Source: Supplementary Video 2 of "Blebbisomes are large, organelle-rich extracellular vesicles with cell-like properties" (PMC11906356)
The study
The authors examine a class of very large extracellular vesicles (membrane-enclosed bodies released by cells) in cultures of human and mouse cells, both cancer and normal. They ask how these vesicles form, what they contain and how they behave after release.

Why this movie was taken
It is part of the basic description of these vesicles, filmed live by differential interference contrast (DIC) microscopy, a transmitted-light method. There is no fluorescent marker; the grey relief comes from differences in optical path through the sample. It is a single panel. The magenta arrowhead indicates a vesicle of the type studied and the two green arrows indicate cells; these marks are drawn on the movie and are not part of the sample. The caption gives neither the cell line nor any treatment. The field is 78 × 57 µm. There are 55 frames over 15.3 min, so about 17 s apart if evenly spaced. No clock is visible in the first and last frames.

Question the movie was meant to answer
What do the outline, surface and position of the vesicle do over about 15 min, and how does this compare with the neighbouring cells?

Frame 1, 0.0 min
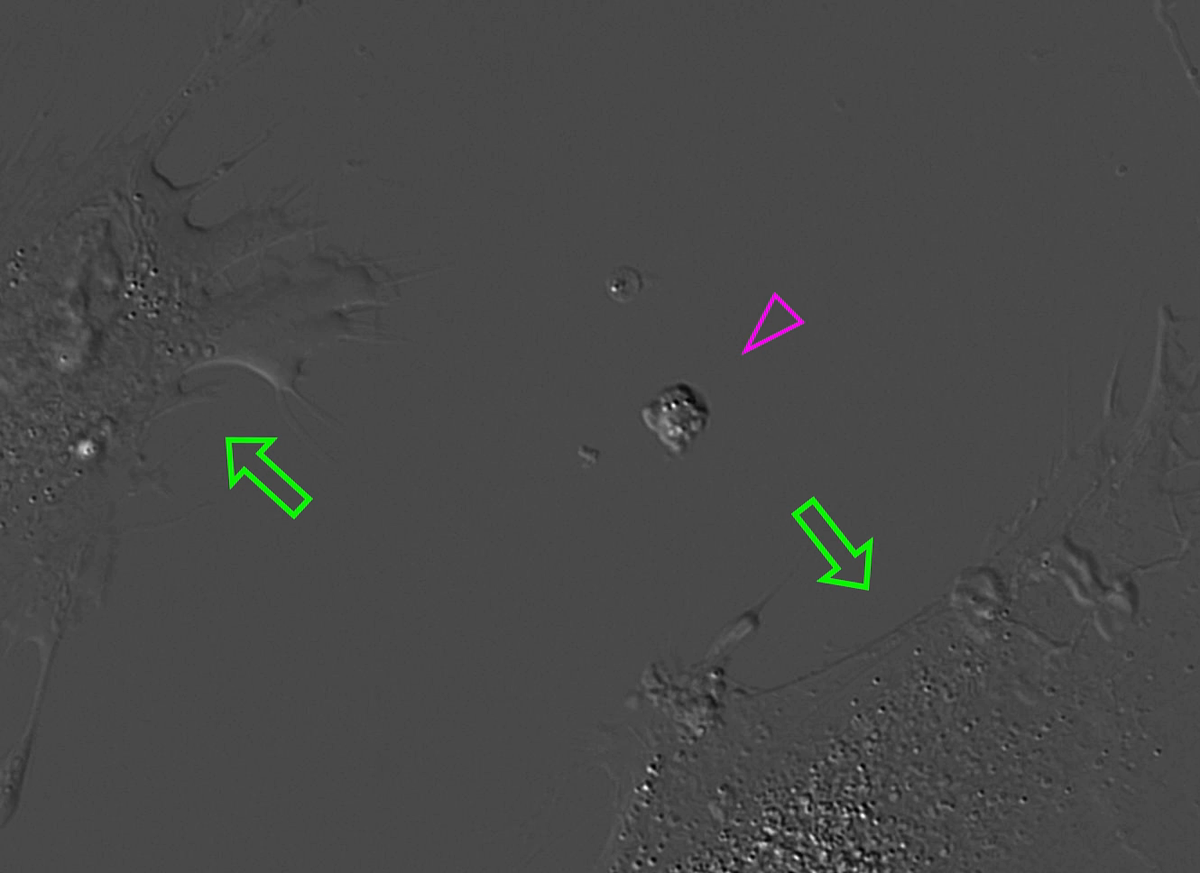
Two well-spread adherent cells flank a detached, membrane-bound body about 4 µm across, and the movie asks whether that body behaves as a passive parcel or keeps some of a cell's mechanical activity. Cells normally change shape by actin polymerisation, which pushes out lamellae and filopodia, and by myosin contraction of the cortex, which can pressurise the cytoplasm and drive out blebs. A vesicle lacking such machinery should only drift, jiggle or slowly change volume.

At the start, the vesicle sits in open space roughly 10 µm or more from either cell, with no visible tether. Its outline is lobed rather than smoothly round, and its strong internal relief suggests dense, uneven contents or a folded surface. The lobes could be blebs, but a single frame cannot separate these from a crumpled membrane, an apoptotic fragment or a clump of debris. The smaller, rounder body nearby, about 2 µm across, may serve as an internal comparison.

The cell on the left extends a thin lamella with fine filopodia or retraction fibres, its edge arching inward between probable adhesion points. The other cell is flat and packed with granules, probably lysosomes, endosomes or lipid droplets, and its long concave margin suggests tension between anchored ends.

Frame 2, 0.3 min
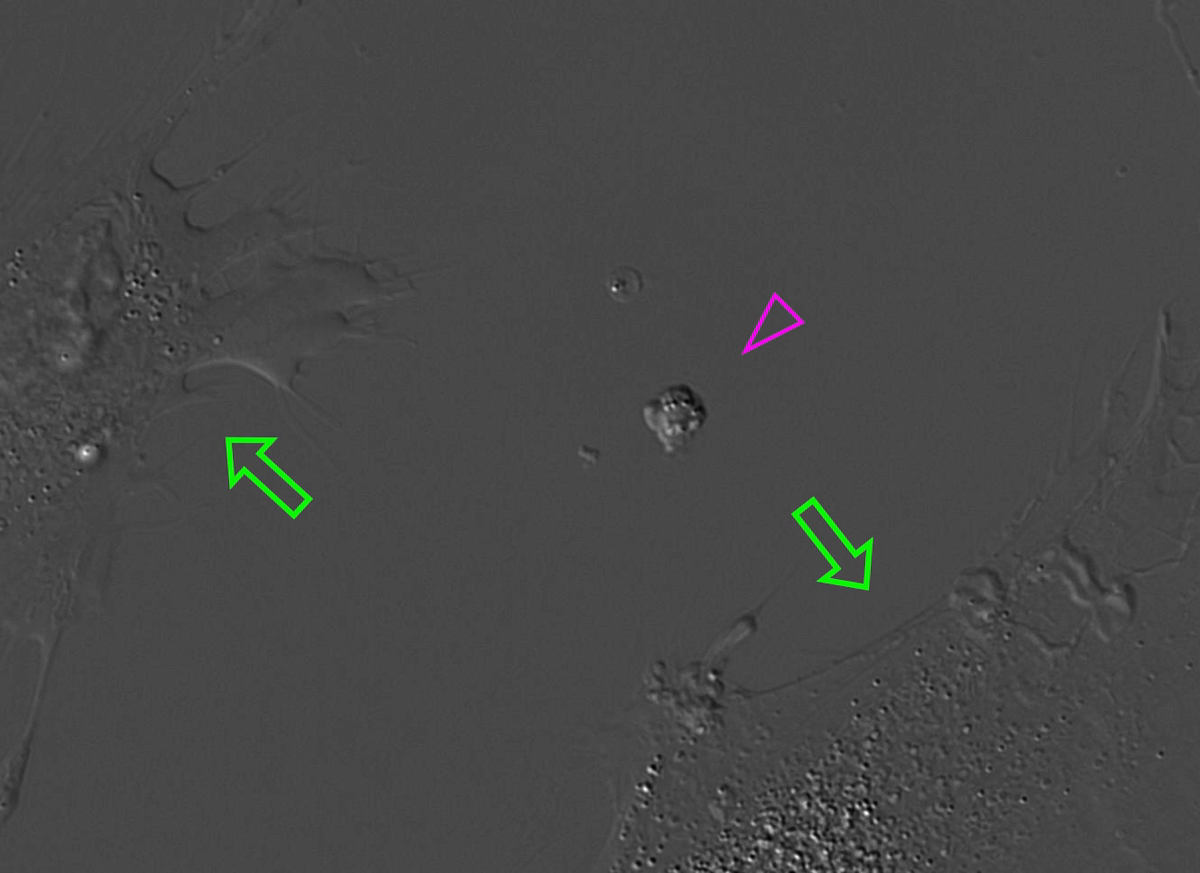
The vesicle's surface may already be remodelling: within about 17 s the lobe facing the left-hand cell looks rounder and better separated and the lower end has narrowed into a small knob, yet the body has not moved and its brightest internal granules keep their places. The smaller round body keeps its outline and its off-centre dense granule, so stage drift or a general focus shift is an unlikely cause. The steady granules also argue against a large turn, though slight rocking of a lumpy vesicle could still alter the relief. If the lobes are blebs, local cortical weakening and internal pressure would suit this timescale, but one interval cannot show that.

The left-hand cell is clearly active. Its lamellar tip reaches roughly 1–2 µm further into the open space and its fine projections are rearranged, probably through actin-driven protrusion or ruffling. The granular cell's concave margin holds still, consistent with an edge under tension between anchored ends.

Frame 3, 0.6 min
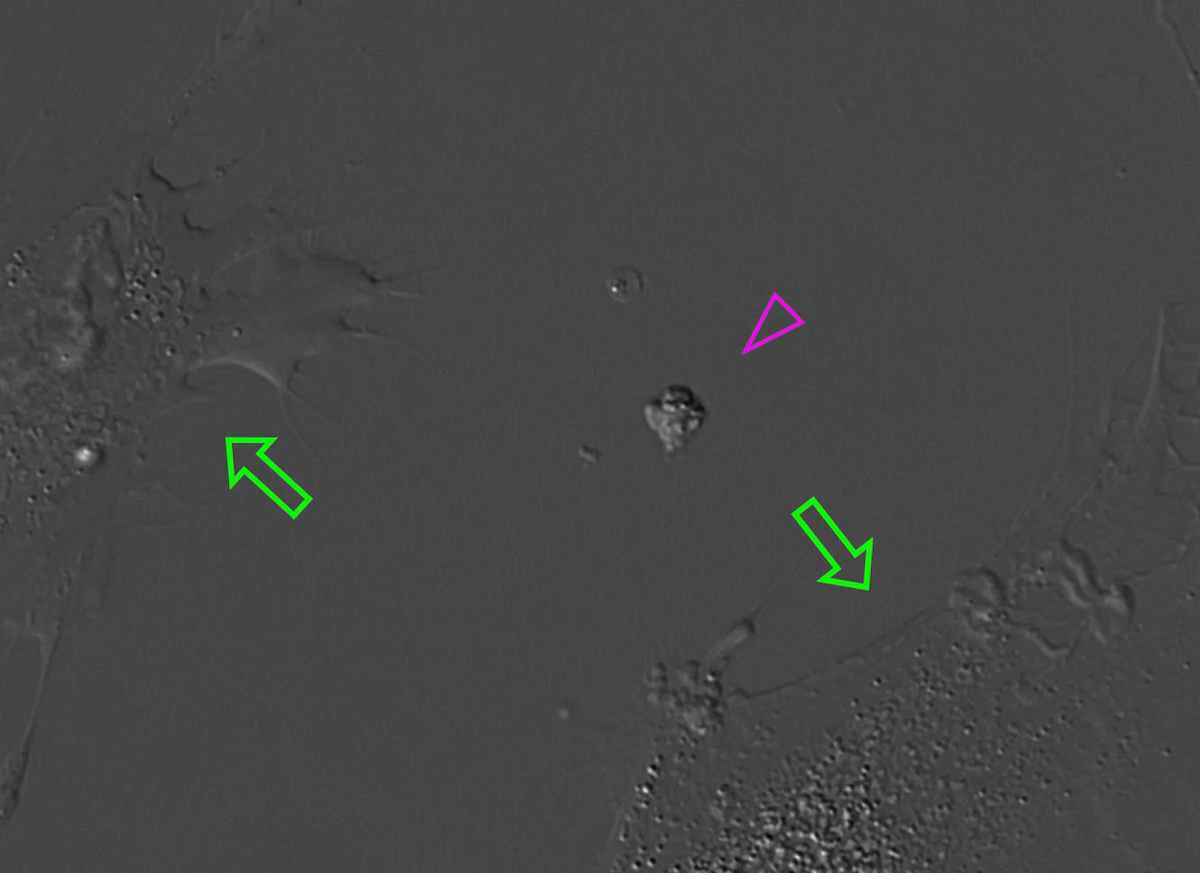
The vesicle keeps changing shape in place, which makes active surface remodelling somewhat more likely. Its upper part now forms a rounded cap set off by a notch, the side away from the left-hand cell has become more angular, and the lobe facing that cell is less separated than it was 17 s ago. The lower knob persists. Unequal changes around the outline fit local blebs swelling and subsiding better than uniform swelling, though rocking of a lumpy body is not excluded. Thin fibres at both cells have also faded, so a small focal change may add to the altered relief, although the smaller round body again looks the same.

In the left-hand cell, the ruffled lamellar tip has drawn back by roughly 2 µm or flattened, leaving fine filopodia or retraction fibres projecting ahead. The gain seen earlier was therefore probably transient ruffling rather than sustained advance. The granular cell's concave margin stays fixed.

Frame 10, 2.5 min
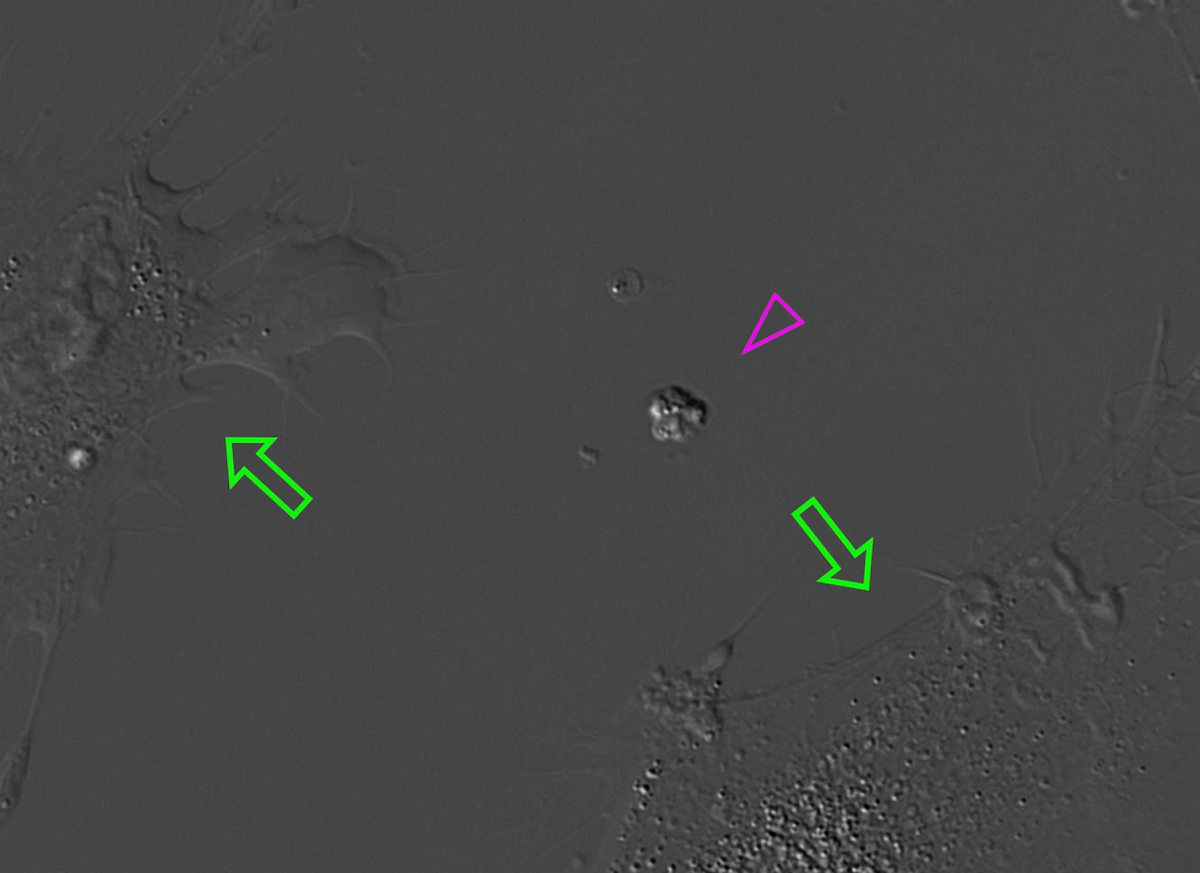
The vesicle replaces one surface shape with another while staying in place, which strengthens the case for blebbing. It keeps its kite-shaped outline and lower knob until about 1.1 min. By 1.7 min the knob has gone, and by 2.5 min the body is a compact cluster of rounded lobes, each about 1–1.5 µm across and divided by clefts. Rounded lobes suit membrane pushed out by internal pressure better than a crumpled fragment does, and the knob was probably drawn in as cortex beneath it contracted. Rolling could also hide the knob, but the neighbouring round body and the small debris particle remain unchanged.

The left-hand cell turns its ragged, ruffling tip into a broad lamella by 1.7 min, with scalloped edges between fine projections. Actin-driven spreading between adhesion points probably filled the gap, so the earlier withdrawal was brief.

The granular cell largely holds its long margin but is busy at both ends. At its lobed corner a swollen spike, already trailing a fine filament, draws its tip back about 2 µm, while a round, bleb-like lobe about 1 µm across swells by 1.7 min and has shrunk by 2.5 min. Beside its ring-shaped fold it extends a thin spike by 2.3 min.

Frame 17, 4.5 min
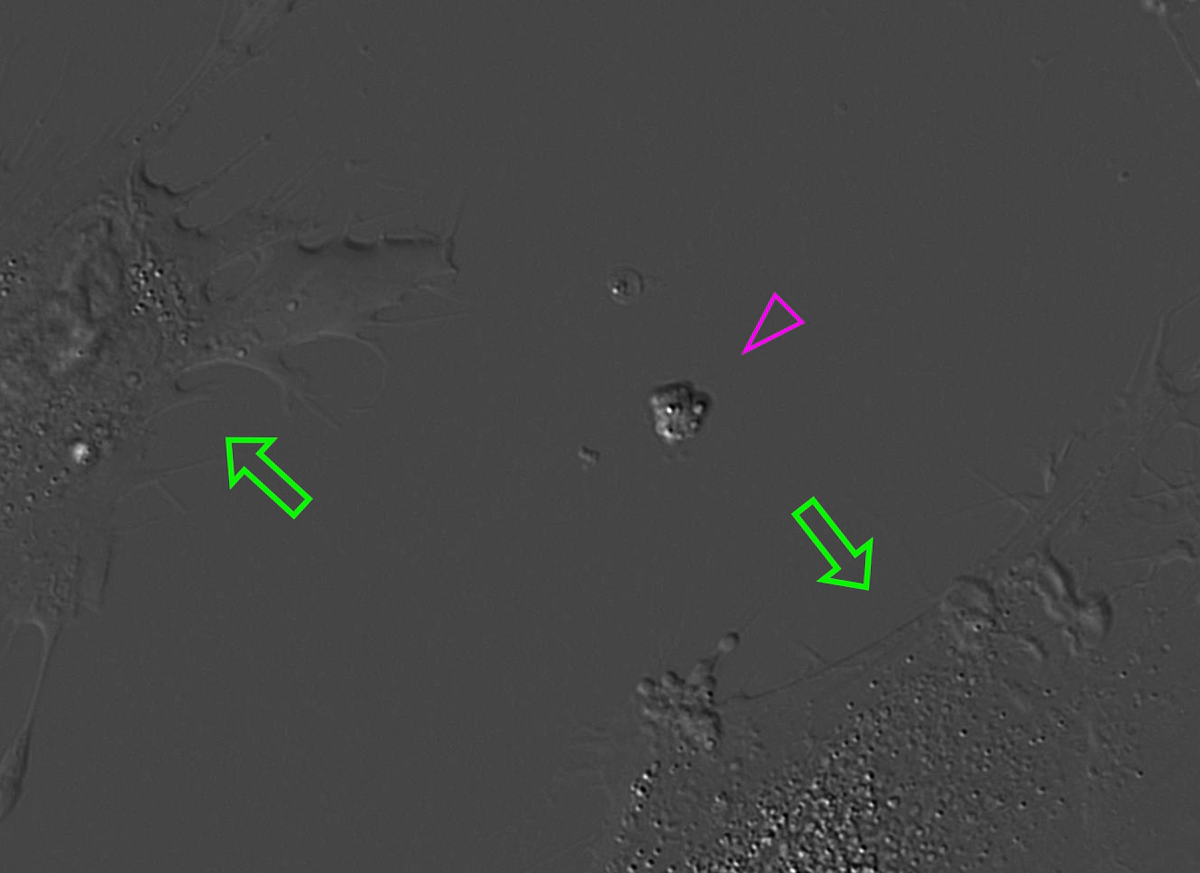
The vesicle pushes out lobes one after another without moving, a pattern that suits blebbing. It becomes roughly five-sided by 3.1 min, then by 3.4 min raises a round bud about 0.7 µm across on its upper rim, where there was none 17 s before. The bud broadens and merges into the rim by about 4.2 min, as another lobe bulges out about 0.5 µm on the side away from the left-hand cell; by 4.5 min the upper shoulder nearer that cell has moved out too, giving a flatter top and a ragged lower edge. In blebbing cells, blebs swell in 10–30 s and retract over 1–2 min [PMC4632591], so this pace fits pressure-driven blebs drawn back by cortex. A prominent inner granule stays within about 0.2 µm while the outline changes, which argues against rolling.

The left-hand cell extends a narrow lamellar point about 3–4 µm from 3.1 min onward. Its tip is ruffled at 4.0 min and sharply cornered by 4.5 min, as expected if actin-driven protrusion is followed by tension across new adhesions.

The granular cell keeps its long margin and continues to bud rounded, bleb-like lobes at its corner. Between 3.7 and 4.0 min a bulb appears 2–3 µm out along the spike's fine filament, beyond a swelling that stays behind, and grows to just over 1 µm; membrane or cytoplasm may have gathered there. It remains attached.

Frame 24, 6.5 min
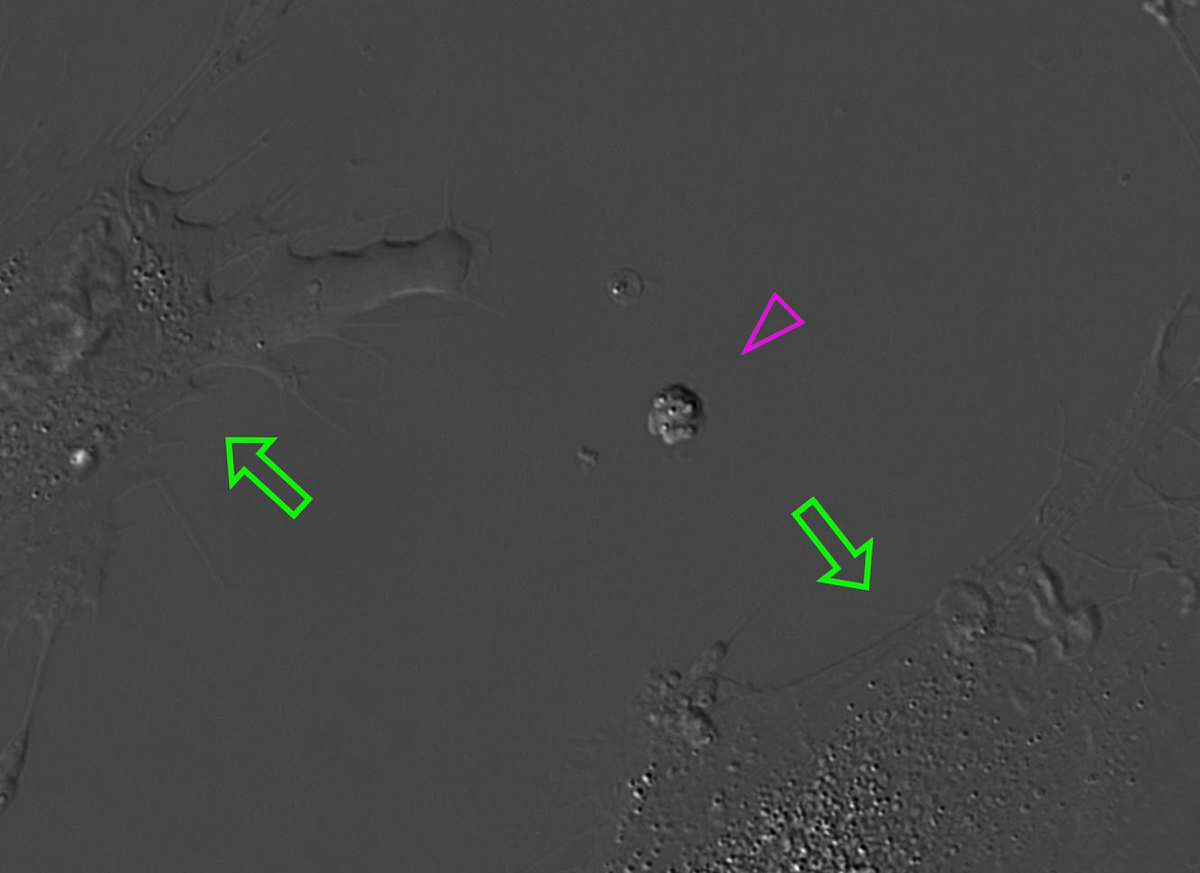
The vesicle draws its ragged outline into a rounder, more compact body, as a cortex would if it tightened and retracted broad lobes. It is still angular, with a peaked upper end, until about 5.7 min; by 6.0–6.2 min the corners have softened and its projected area has fallen by about 10%, with small rounded bumps crowding the surface. The central granule stays within about 0.2 µm throughout, so a lumpy body turning end-on is an unlikely explanation. The rounding is brief, because by 6.5 min a shallow broad lobe is swelling on the side facing the left-hand cell. Contraction and local blebbing probably run together here rather than one replacing the other.

The left-hand cell reworks its lamellar tip: the sharp corner becomes a beak, then by 6.2 min a blunt, thickened end about 1 µm farther out. The lamella also narrows as its lower edge smooths, so actin-driven protrusion at the tip is probably paired with withdrawal of the flank. A vacuole of about 1 µm, possibly a macropinosome, has shifted outward within it.

The granular cell's bleb-like corner lobes partly subside and its bulb shrinks back onto the spike without being released, while the long margin holds.

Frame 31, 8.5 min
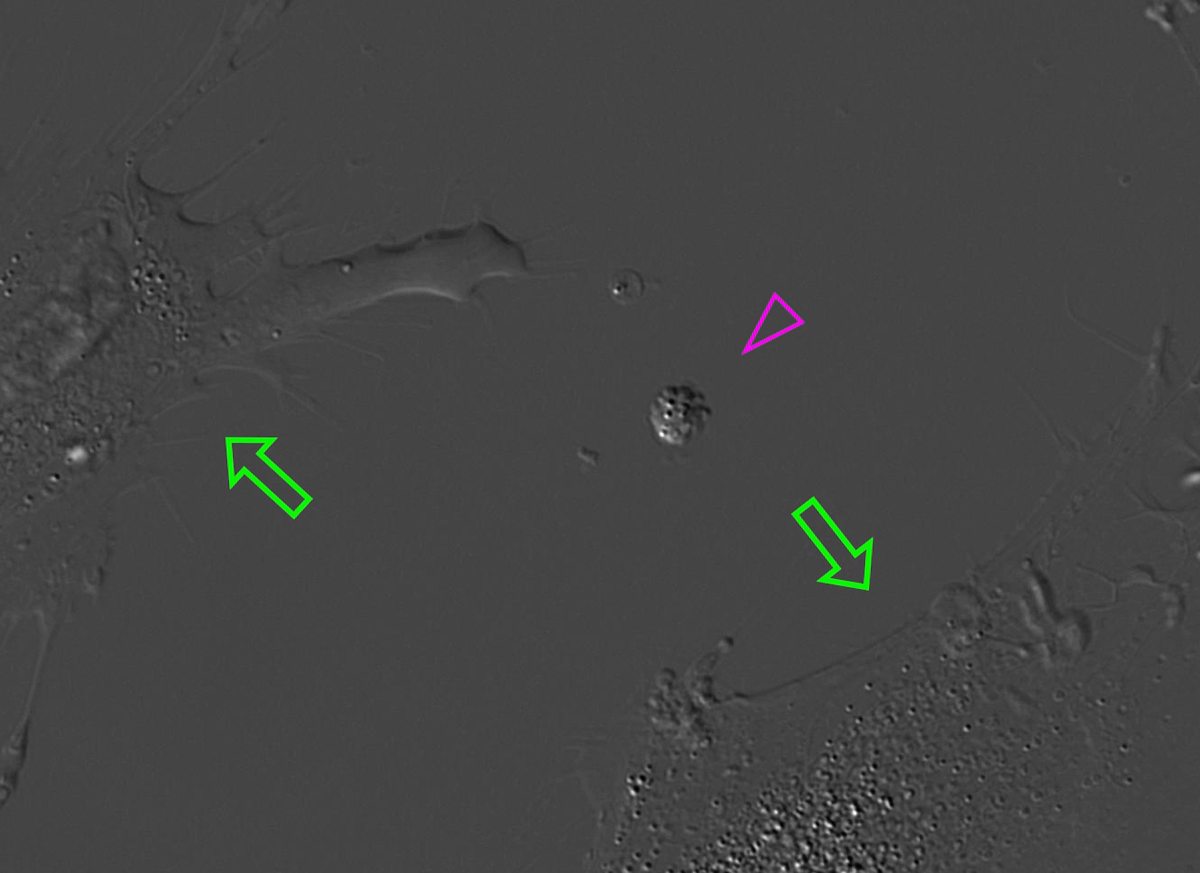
The vesicle swells and reshapes separate lobes, then covers itself in finer relief by 8.5 min. A broad lobe facing the left-hand cell is out from 6.5 to about 7.9 min, a rounded bud of under 1 µm rises beside it on the upper rim at 6.8 min, and by 7.4 min the side away from that cell has pushed out a tapering projection, widening the body from about 4.0 to 4.3–4.4 µm. The rounded lobes suit blebs. The projection narrows to a point by 7.9 min and persists as thin ridges at 8.5 min, which pressure alone explains less well; actin-based projection or membrane held at its tip could add to it. Three internal granules keep their order and each shifts less than about 0.4 µm, so the vesicle has not rolled to show another face. A loose refractile particle moves about 4 µm between 7.9 and 8.5 min near the granular cell, whereas the vesicle holds its place, so it is probably attached to the substrate.

The left-hand cell drives its lamella roughly 3–4 µm farther, mostly between 7.1 and 8.2 min. Its blunt end becomes pointed and scalloped, with filopodia ahead and a concave lower flank, consistent with actin-driven protrusion followed by tension between new adhesions.

The granular cell thins the spike at its lobed corner into a stalk with a small bulb still attached, while its long margin stays taut.

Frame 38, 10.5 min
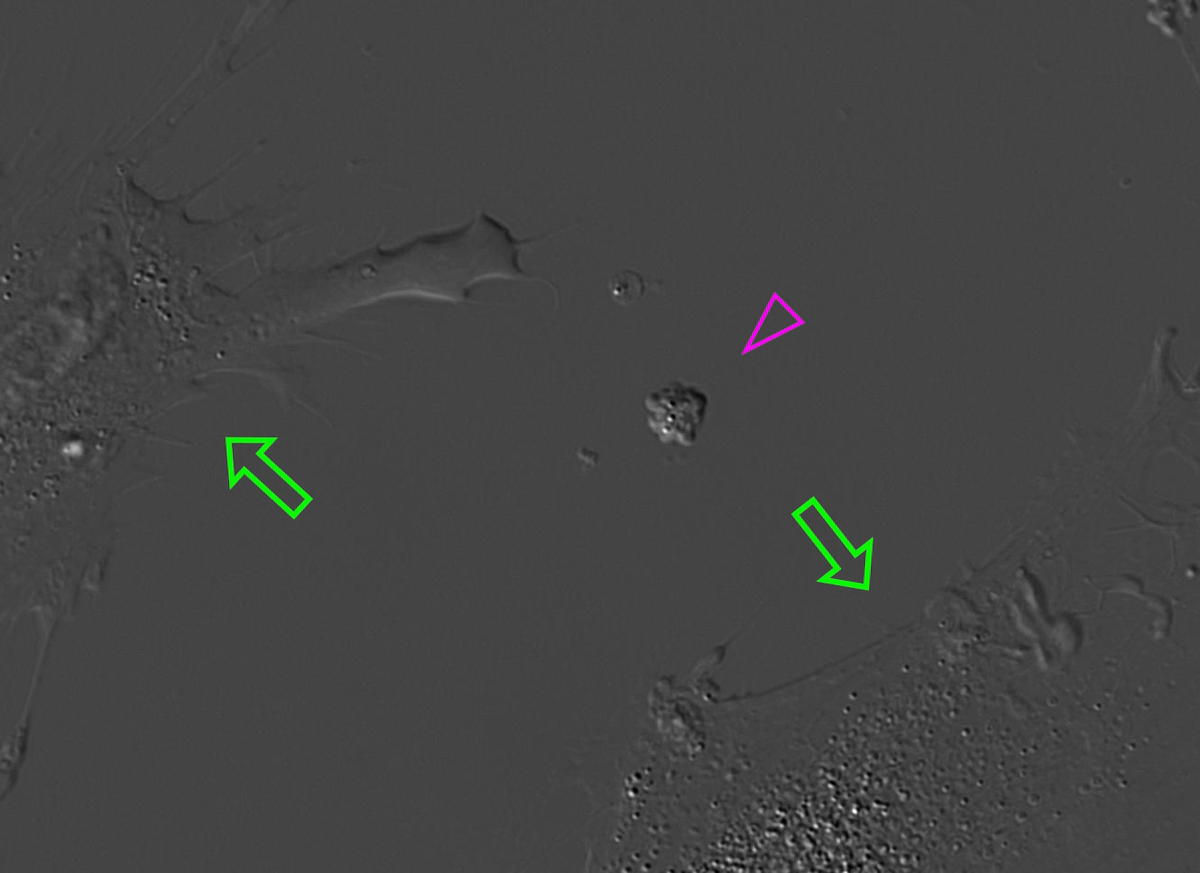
The vesicle sends out a fresh broad lobe toward the left-hand cell and then takes it back. Within about 17 s, by 8.8 min, the rim there moves out about 0.5 µm into a smooth lobe that widens the body from about 4.4 to 4.6 µm; it subsides from about 9.6 min, and a neighbouring lobe bulges beside it at 10.2 min. By 10.5 min the surface is coarser and more angular, with several blunt corners. Fast swelling and withdrawal over a minute or so suit a pressure-driven bleb retracted by cortex. The three granules again keep their order and shift by less than about 0.3 µm, so rocking is a poor explanation for the lobes. A loose refractile particle drifts over the granular cell, covering more than 20 µm in about a minute before leaving view. The vesicle shifts less than 0.5 µm meanwhile, which strengthens the case for attachment to the substrate.

The left-hand cell stops advancing its lamella. Its tip holds or slips back by about 0.5 µm, and its upper corner sharpens above concave edges, so tension between adhesions probably now balances actin-driven protrusion.

The granular cell consolidates its corner lobes into a broader ridge and reshapes its bulbed stalk into a pointed spike with a fine filament. The bulb was apparently reabsorbed or flattened rather than released. The long margin stays taut.

